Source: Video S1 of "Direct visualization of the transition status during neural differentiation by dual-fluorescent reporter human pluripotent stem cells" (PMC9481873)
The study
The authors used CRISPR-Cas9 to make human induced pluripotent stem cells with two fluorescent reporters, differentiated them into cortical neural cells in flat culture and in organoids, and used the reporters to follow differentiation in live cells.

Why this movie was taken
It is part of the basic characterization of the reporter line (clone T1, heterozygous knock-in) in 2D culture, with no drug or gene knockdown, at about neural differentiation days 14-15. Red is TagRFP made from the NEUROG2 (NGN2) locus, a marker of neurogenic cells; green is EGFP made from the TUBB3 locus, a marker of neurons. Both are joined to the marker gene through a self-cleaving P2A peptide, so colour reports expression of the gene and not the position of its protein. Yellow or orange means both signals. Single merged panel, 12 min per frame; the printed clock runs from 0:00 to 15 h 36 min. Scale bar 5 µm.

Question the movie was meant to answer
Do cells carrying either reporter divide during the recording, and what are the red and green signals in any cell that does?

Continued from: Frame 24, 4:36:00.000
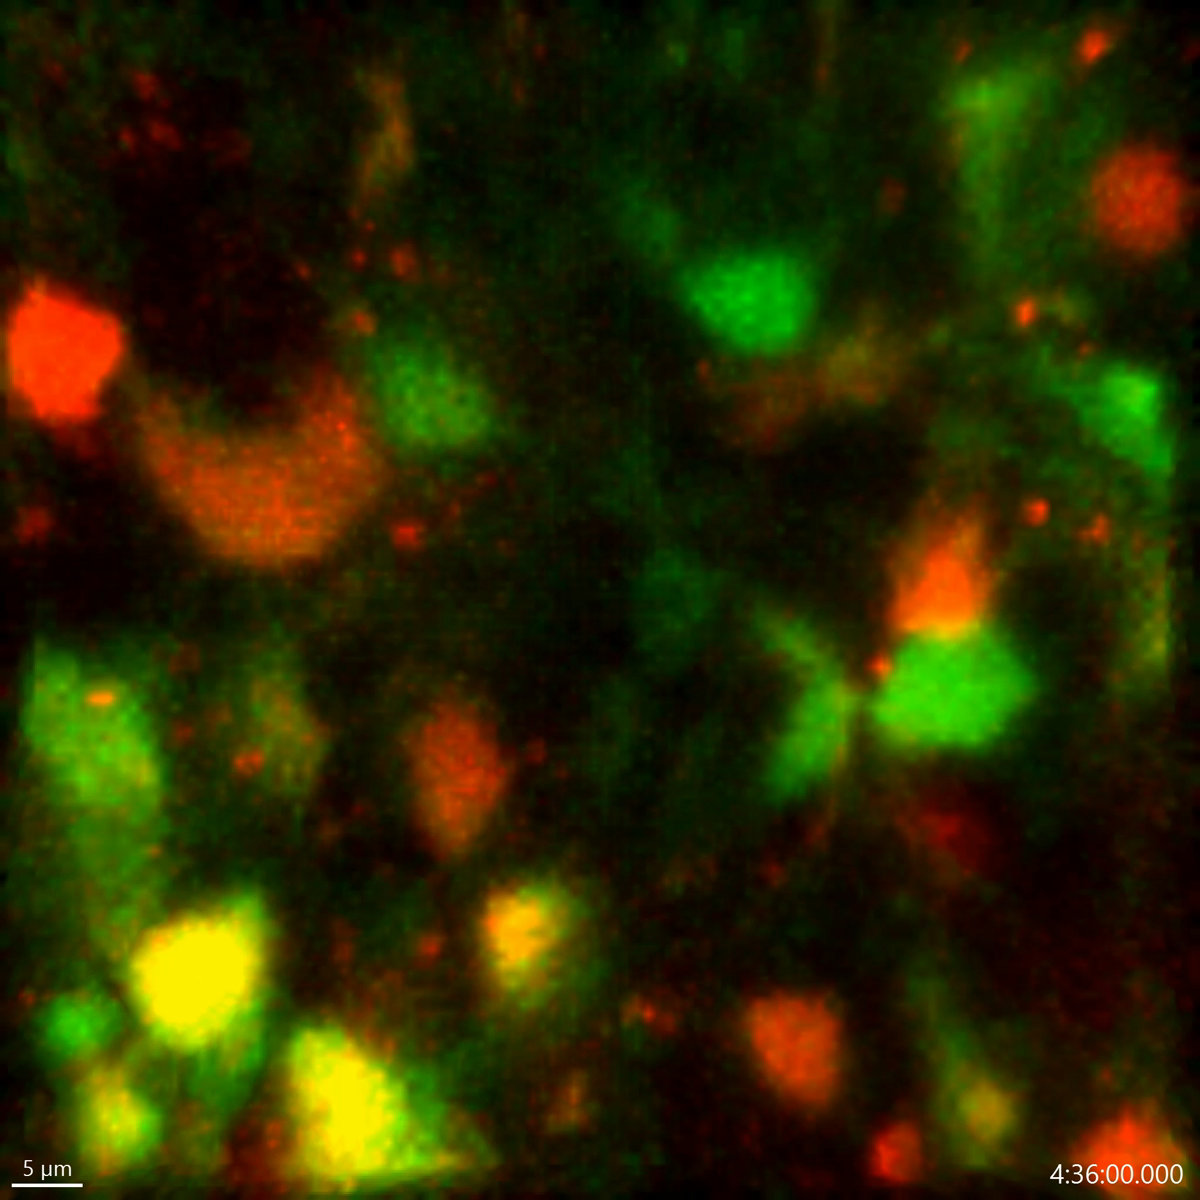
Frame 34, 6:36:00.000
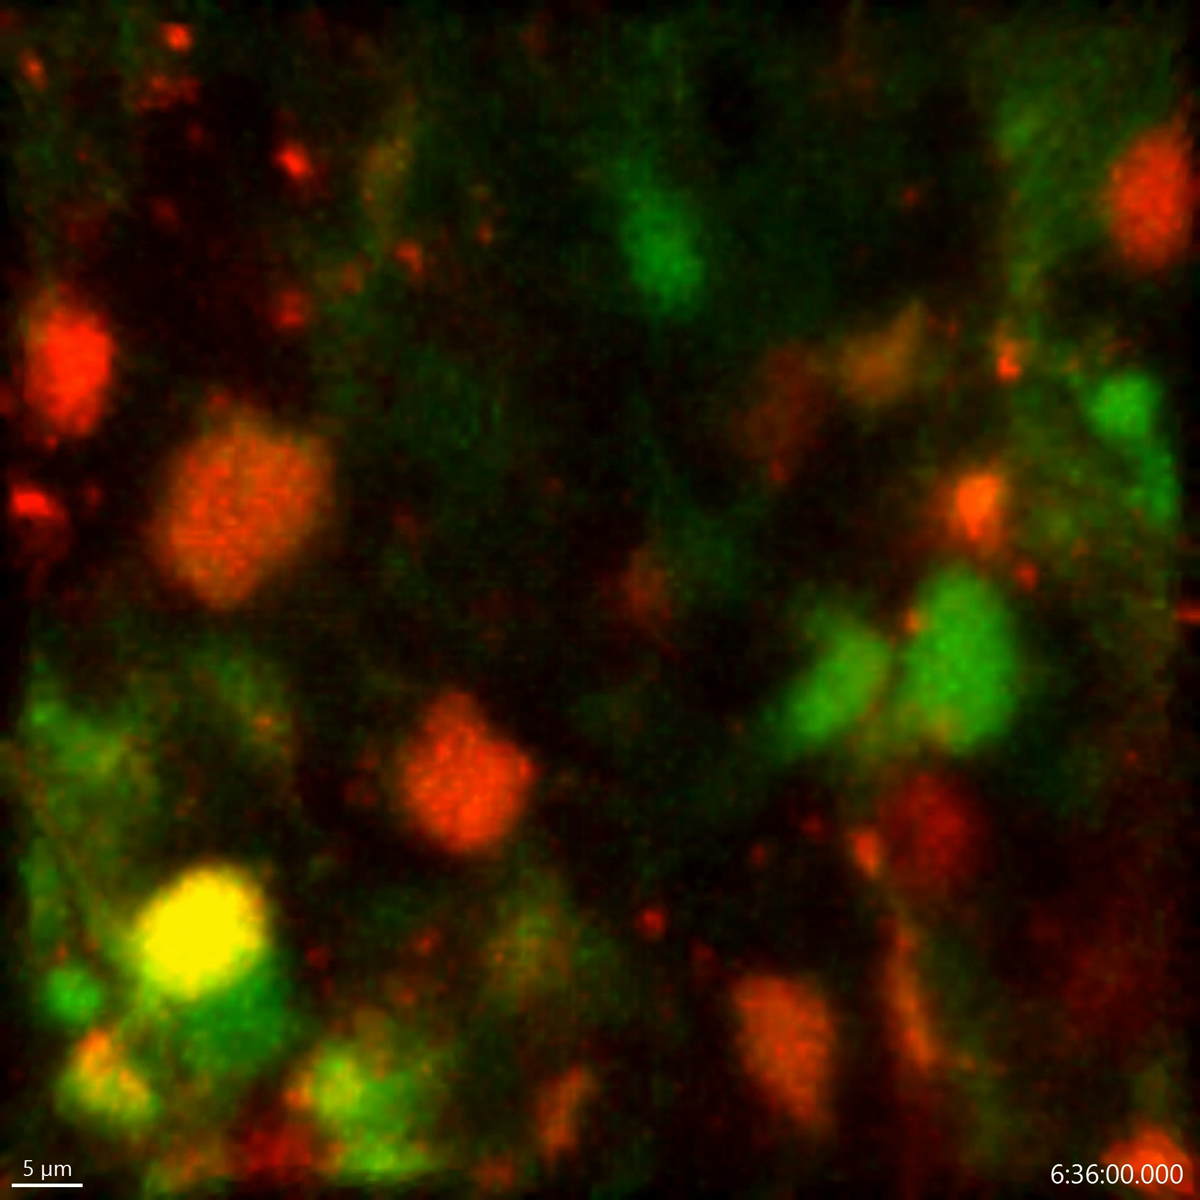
The upper EGFP-dominated neuron now appears to move its cell body. Having shortened earlier, the soma narrows and shifts along its leading process, mostly after 5:12, ending about 7 µm away and dimmer. This fits somal translocation, with some drift in depth.

No reporter-positive cell divides, but two TagRFP-dominated cells merit watching. The large one abandons its crescent by 5:00. The end that met the EGFP-dominated neuron now stands apart as a dim, round TagRFP-dominated body by 5:12 and fades by 5:24, so it was probably the small neighbour parting rather than an arm being withdrawn. The large cell also briefly extends a blunt arm from its opposite side (5:00-5:12), stretches sideways, and becomes a compact oval by 6:36. The central one gradually broadens and brightens. Preparation for mitosis is possible, as are pausing between movements or a change in depth; neither cleaves.

In the column, the EGFP-dominated cell rounds by 5:12, then elongates as its small neighbour broadens beside it. They were already separate, so they are not daughters. A TagRFP-rich spot visible in the larger cell from 5:00 to 5:48 could be a lysosome or overlying material. Nearby, a TagRFP-rich process is visible from 6:12 to 6:36 without a clear parent soma.

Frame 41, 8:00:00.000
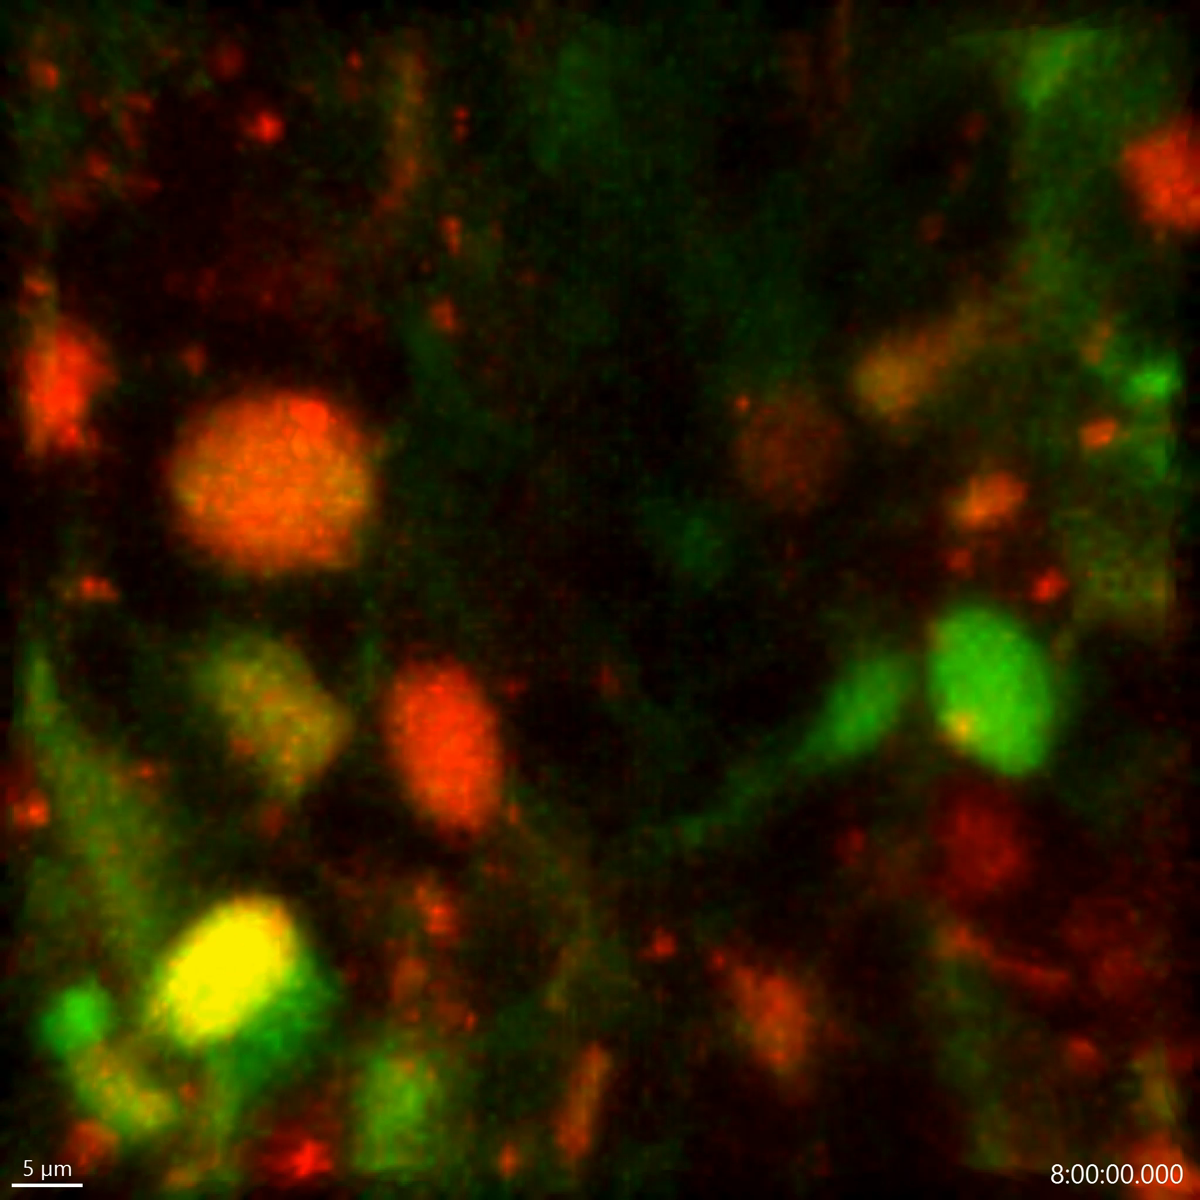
The large TagRFP-dominated cell has become the strongest candidate for mitosis so far. It pushes out a blunt arm from 6:48 to 7:12, then draws in its corners and becomes a broad, nearly round body by 7:36, which it keeps through 8:00, about 14 µm across. Its visible area grows from about 90 to 145 µm². Fast retraction followed by sustained rounding fits mitotic entry, when cortical actomyosin and osmotic swelling round a cell, although a change in depth could add to the area. Without a chromosome label, a pause in migration remains possible, and no furrow is visible. The cell carries EGFP as well as TagRFP, in a ratio that has stayed nearly constant for hours, and its outline is clear in the EGFP signal alone. Its neighbour has brighter TagRFP but less EGFP, so this is not TagRFP leaking into the EGFP channel: TUBB3 was already on before the cell rounded.

The central TagRFP-dominated cell instead narrows to a smooth oval, weakening its case for mitosis.

The small EGFP-dominated neuron in the column separates from its larger neighbour as its soma narrows and a process about 15 µm long becomes clear from 7:12, consistent with neurite extension or an existing process entering focus. A weak double-positive cell sharpens below the rounded cell while the upper migrating neuron fades by 7:12, probably reflecting depth changes.

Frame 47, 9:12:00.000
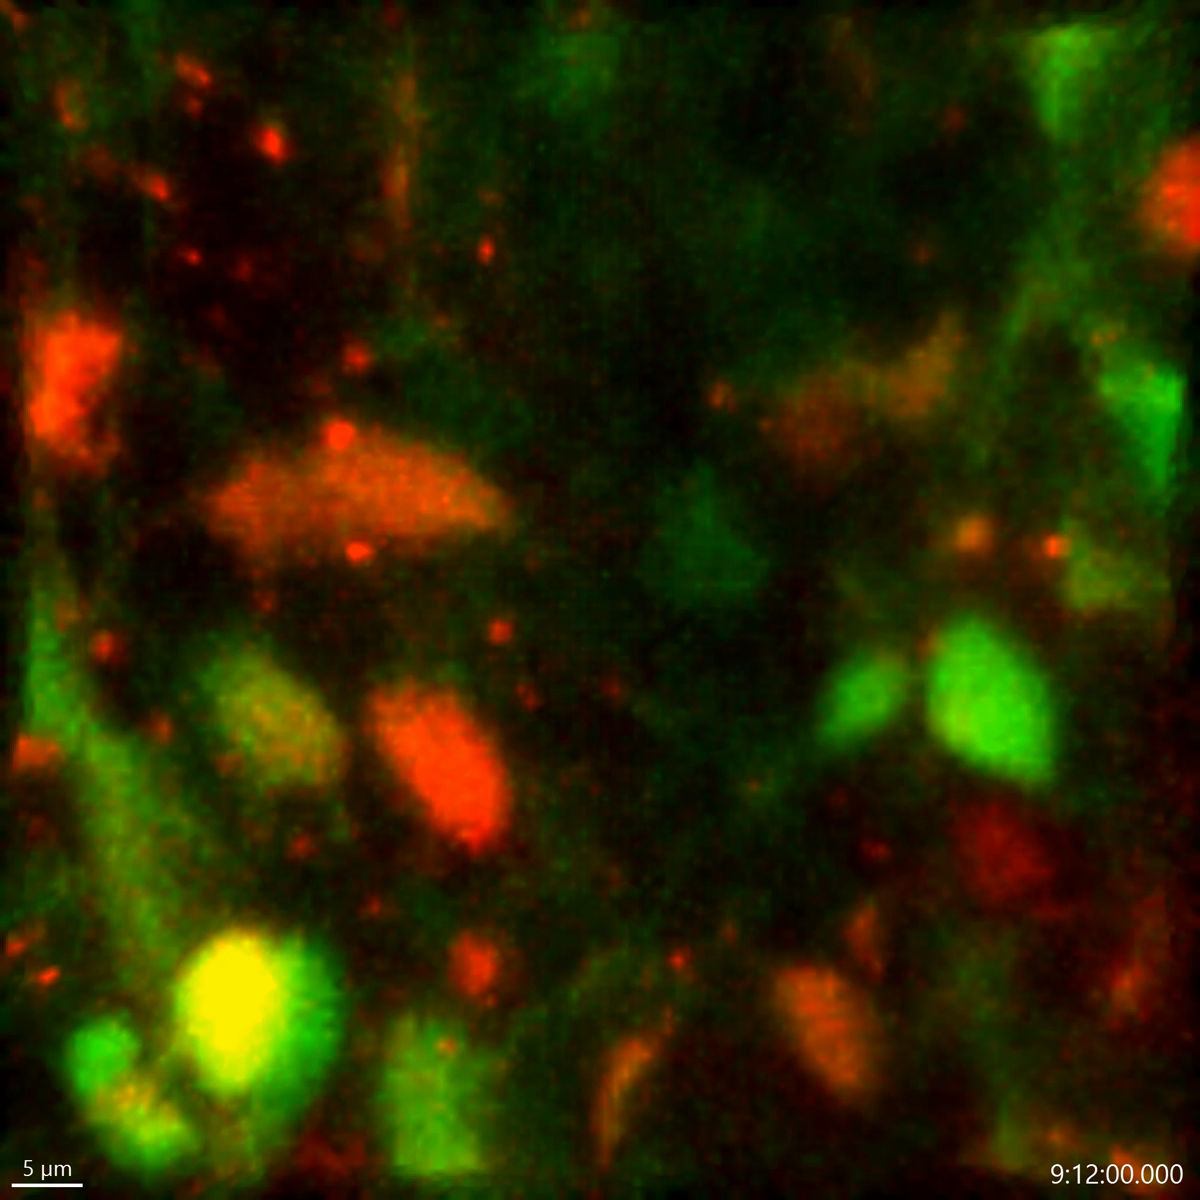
The large TagRFP-dominated cell divides, so a cell that has switched on NEUROG2 can still complete mitosis here. After rounding by 7:36, it has split by 8:12 into two similar-sized daughters about 10 µm across, with a dark gap between them. Anaphase and furrowing therefore fell within one 12-minute step, as expected if a contractile actomyosin ring cleaved it. Both daughters inherit strong TagRFP with weaker EGFP, in nearly the mother's ratio, as freely diffusing proteins should. The weak EGFP suggests that TUBB3 expression had begun before division. This fits a neurogenic, probably intermediate, progenitor, though the daughters' fates are unknown.

The daughters lose their roundness by 8:24, reach toward each other and spread into touching wings by 8:36-8:48. By 9:12 they look like one spindle: overlap is likeliest, but without a membrane marker, failed abscission and re-fusion cannot be excluded.

The small EGFP-dominated neuron's process fades progressively, through retraction or a change in depth.

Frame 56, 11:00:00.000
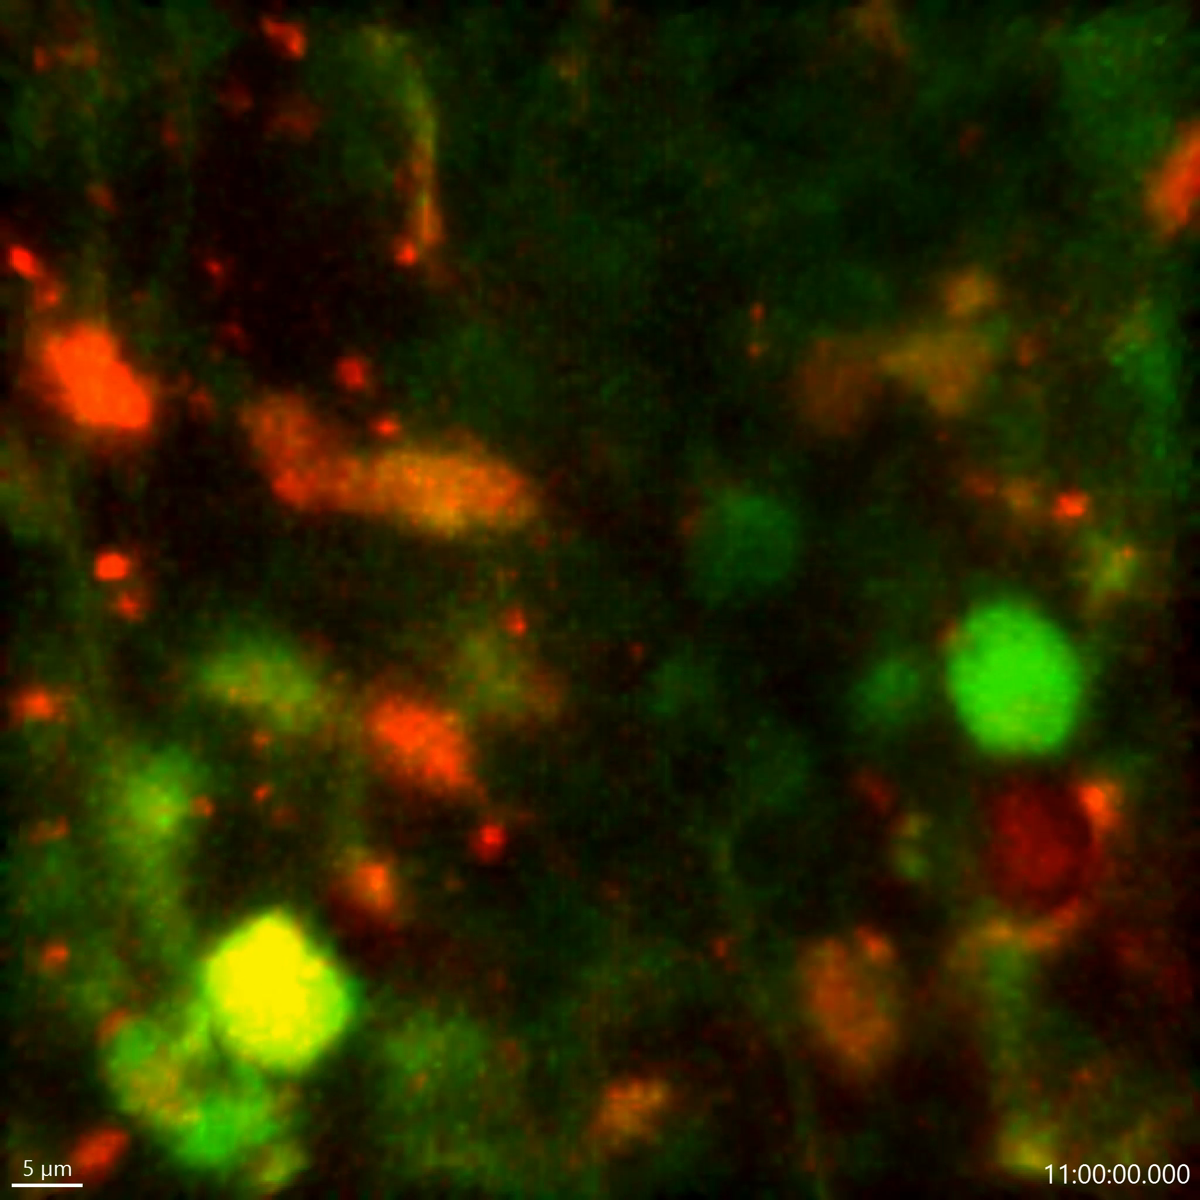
The two daughters of the dividing TagRFP-dominated cell are probably separating their territories again. Their shared spindle develops a waist from about 9:48 and by 10:24 resolves into a bent, TagRFP-dominated body joined to a longer one carrying visibly more EGFP. That weakens the re-fusion I left open, since cytoplasmic proteins should mix in one cell, but a membrane bridge or contact could still link them. The EGFP difference may mean that one daughter is raising TUBB3 expression faster, a possible sign of unequal progress toward neuronal fate, although an overlapping EGFP-positive neuron would look similar.

No second division is seen. The larger EGFP-dominated cell in the column becomes nearly round, about 10 µm across, by 11:00. It rounded and relaxed before, so this is not yet evidence of mitosis. Its small neighbour shows a process at 9:48-10:00, then loses it and dims. Below them, a TagRFP-rich process curves around a weakly TagRFP-positive round cell, probably through contact.

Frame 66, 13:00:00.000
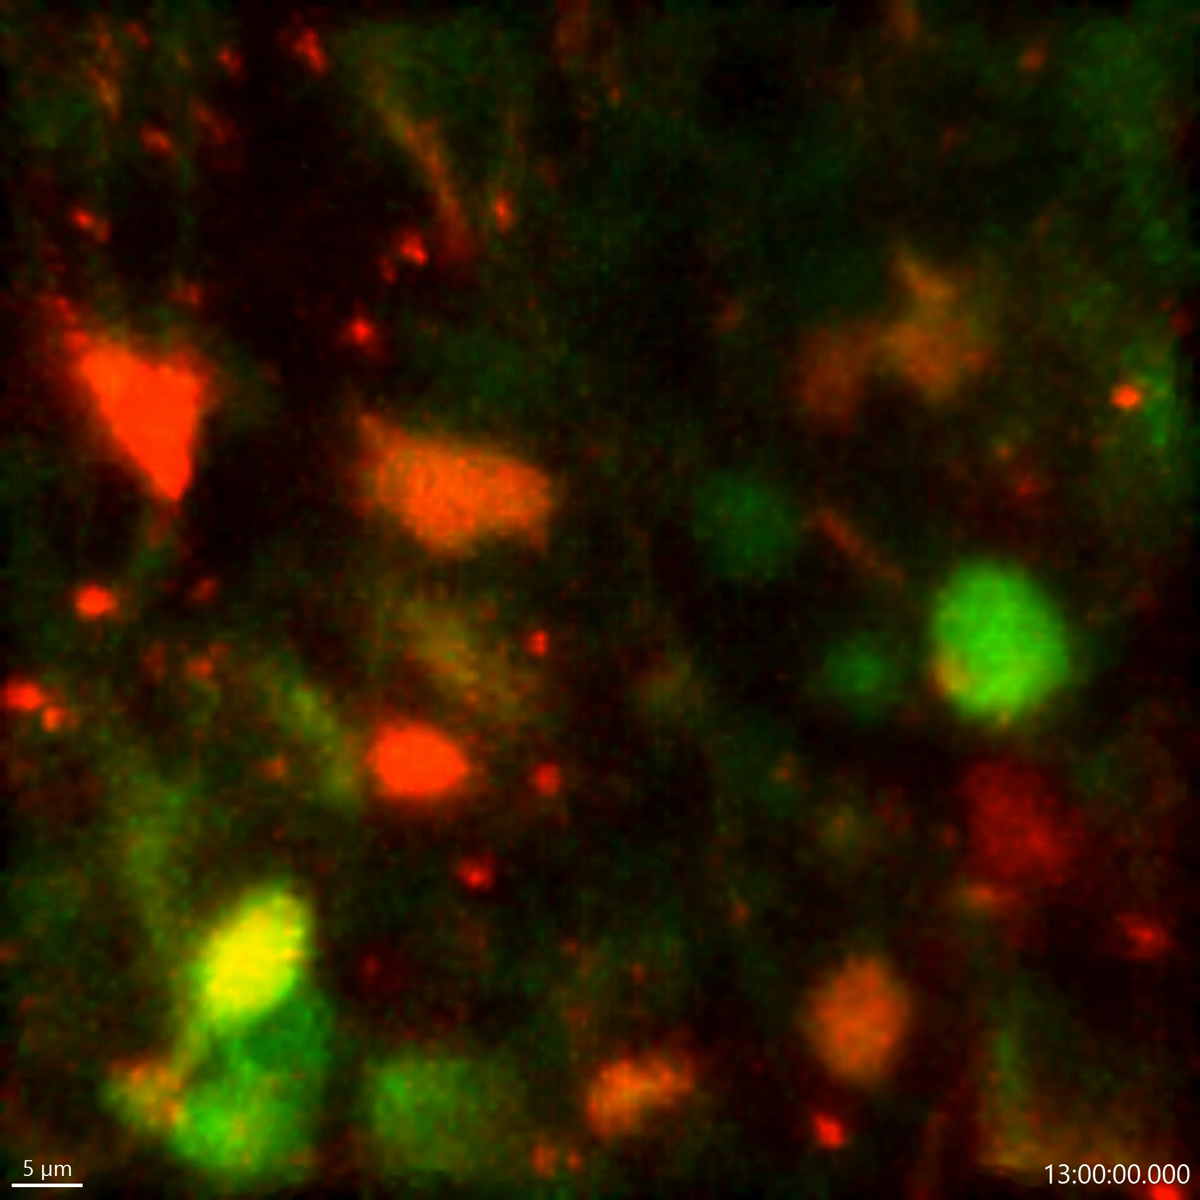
The daughters of the dividing cell still show no clear lasting separation. The waist between them fills by 11:36, and by 12:24 a single compact, TagRFP-dominated body with a nearly even reporter ratio occupies their place, becoming angular by 13:00. One daughter may have slid behind the other or left the imaged plane; re-fusion remains possible. The EGFP difference has not lasted, so my suggestion of unequal TUBB3 expression is weakened, and an overlapping neuron now fits better.

The neighbouring TagRFP-dominated cell enlarges and polarizes. It puts out a process about 8 µm long by 12:24, which then thins while the soma tapers toward it, as expected if a young neurogenic cell were following a leading process. Thin strands toward the daughters at 12:00-12:24 may be transient neurite contacts.

The EGFP-dominated cell in the column stays round for two hours without cleaving, which argues against mitosis. The bright double-positive cell elongates into a teardrop by 12:00, also without dividing, more like a migrating neuron.

